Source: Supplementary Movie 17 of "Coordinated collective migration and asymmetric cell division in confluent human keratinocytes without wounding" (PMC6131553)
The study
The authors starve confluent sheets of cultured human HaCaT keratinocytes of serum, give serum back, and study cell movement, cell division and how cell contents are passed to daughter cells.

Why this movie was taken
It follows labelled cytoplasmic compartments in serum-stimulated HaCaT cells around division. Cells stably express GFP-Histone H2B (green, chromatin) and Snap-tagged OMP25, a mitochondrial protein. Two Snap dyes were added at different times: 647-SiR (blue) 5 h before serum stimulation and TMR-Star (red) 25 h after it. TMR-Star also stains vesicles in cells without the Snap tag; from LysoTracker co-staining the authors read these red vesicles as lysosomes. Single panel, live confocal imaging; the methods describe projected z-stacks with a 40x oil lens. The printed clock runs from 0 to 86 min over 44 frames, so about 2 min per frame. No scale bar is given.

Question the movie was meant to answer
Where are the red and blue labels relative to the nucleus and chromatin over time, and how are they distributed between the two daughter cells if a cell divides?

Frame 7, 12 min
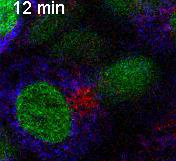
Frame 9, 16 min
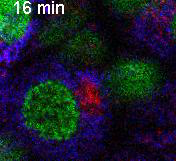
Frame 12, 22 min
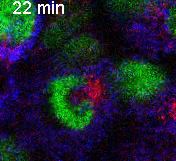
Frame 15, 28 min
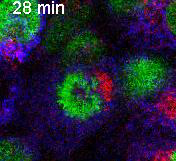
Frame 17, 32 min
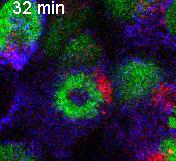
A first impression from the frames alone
A TMR-Star cluster gathers before prophase, stays as one unit through mitosis and goes almost wholly to one daughter. Seen: a diffuse TMR-Star patch tightens beside the nucleus at 4-14 min, just before H2B turns granular. It keeps to one flank through ring and plate stages, then travels with one chromatid set at 60-64 min; the sister shows only specks, while 647-SiR surrounds both sets. Established: lysosomes are often shared roughly equally at division, though unequal sharing is reported in some stem cells. Inference: an organelle hub that does not break up or spread around the spindle makes partition nearly all-or-none. Off-centre position at the split could suffice without active sorting, and TMR-Star also stains vesicles, so this need not be young mitochondria.

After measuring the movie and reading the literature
Lysosome-like cluster goes mostly to one daughter cell
In the one dividing skin cell of this movie, a patch of dye-labelled vesicles gathers beside the nucleus, stays together through division and ends up mostly in one daughter, which is the result the authors published the movie to show.

Tests that this claim would need and that cannot be run here come first: no centrosome marker, no unprojected stack, no motor inhibition, and only one division in the movie. Cause is therefore untested.

What is seen, in 1 of 1 dividing cell, agrees with the first reader. Peak red beside the nucleus rises from 55-62 to 159-174 in the first 20 min, and the share of local red within 8 px goes from 0.16-0.18 to 0.24-0.30. Part of this is shared brightening, since blue and distant red also rise, and the cluster's overall spread hardly shrinks until metaphase. From 22 to 56 min one component holds nearly all strong red, with fragments of at most 17 px, 21-29 px towards the future upper daughter. After division, 164-344 strong red pixels lie around the upper chromatin and 0-5 around the lower. Upper share is 67-73% of all ring red, or 80-86% in early frames with a blue-correlated haze removed. Blue is near even at 0.92-1.24. 'Almost wholly' fits the compact cluster, not total label.

The other movie able to test this, Movie 18, agrees (1 of 1): LysoTracker gathers and the authors print 71% and 29%. Measured there, gathering is moderate, 0.43 to 0.55, and then relaxes to 0.34-0.48, so the hub is not equally compact throughout. Movie 16 shows the two dyes on the same vesicles.

The source paper reports the whole finding, citing this movie: gathering on the centrosome side immediately before mitosis, then preference for P2 daughters. Fig. 6a is this cell, with 23 TMR-Star and 37 LysoTracker divisions plotted. Supplementary Fig. 10 gives another cell and the controls against a mitochondrial reading. Means of 53.9 and 62.8 speak against near all-or-none sharing as a rule.

The likely reading is lysosomes gathered on one side and passed on with that side. The centrosome link is the authors' suggestion. My geometry does not clearly back a pole tether: the cluster is 67-78 degrees off the outward spindle axis at 60-62 min, then 12 degrees at 64 min, though tilt could do this. Passive position and active sorting cannot be separated. The nearest other paper I opened, PMC8836802, shows unequal lysosomes in about 27-40% of human neural stem cell divisions. The finding is real but already published with this movie, so I score it low.

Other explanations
1) Young mitochondria sorted by age, about 3%. 647-SiR is nearly even (0.92-1.24). The authors saw the same with labels swapped and saw TMR-Star vesicles without a Snap tag.
2) Focus or projection artefact, about 7% for the skew. Gathering is partly inflated, as red and blue elsewhere rise. 8-12-slice projections could miss label. It does not explain a one-sided cluster held through 38 min.
3) Passive partition of an off-centre hub, without sorting: fits 1 of 1 cell and overlaps the best explanation. Untested.
4) Near all-or-none inheritance as a rule: not supported. Means are 53.9 versus 62.8 (n=23) and 39.5 versus 57.4 (n=37), and some pairs in Fig. 6d run the other way (read by eye). These measures may include diffuse background.

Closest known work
PMC6131553 (opened): same cell, same claim; its mean skew is milder than 'almost wholly'. Nothing new of substance is left.
PMC8836802 (passages read): human neural stem cells; LAMP1 is unequal in 26.5-30.2% of divisions with FGF2 and 38.1-40.2% without, unequal meaning at least 50% more in one daughter. Same: unequal lysosome shares. Differs: cell type, fixed and LysoTracker assays, link to Notch. It also cites unequal lysosome segregation in the human blood lineage.
PMC8909281 (abstract only): lysosome composition in mitosis, not partition.
Katajisto et al., cited by the source paper, not opened: Snap-OMP25 asymmetry read as mitochondrial age.

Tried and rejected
Hidden sister red: a weak haze correlates with blue (r 0.75-0.88), so I also reported the share with it removed. Focus or gain as sole cause of gathering: rejected only in part. 
Movie 18 measures: the first automatic tracker gave no steady trend (0.28-0.39 to frame 31, 0.17 at 34). Repeated with positions read from frames and an 18-px window, the share within 60 px goes 0.43, 0.47, 0.42, then 0.52-0.55 at frames 12-18, and back to 0.34-0.48 later. So gathering there is moderate and not kept at full strength: the hub spreads during mitosis. Bright pixels within 18 px are 0.73 to 0.92 (frames 1-12), then 0.59-0.83. My circles in frames 39-40 give 66-68% raw and 76-82% background-subtracted, near the printed 71%. 
Spindle-pole tether: measured and not clearly supported. Mitochondrial age: rejected on the authors' label swap.

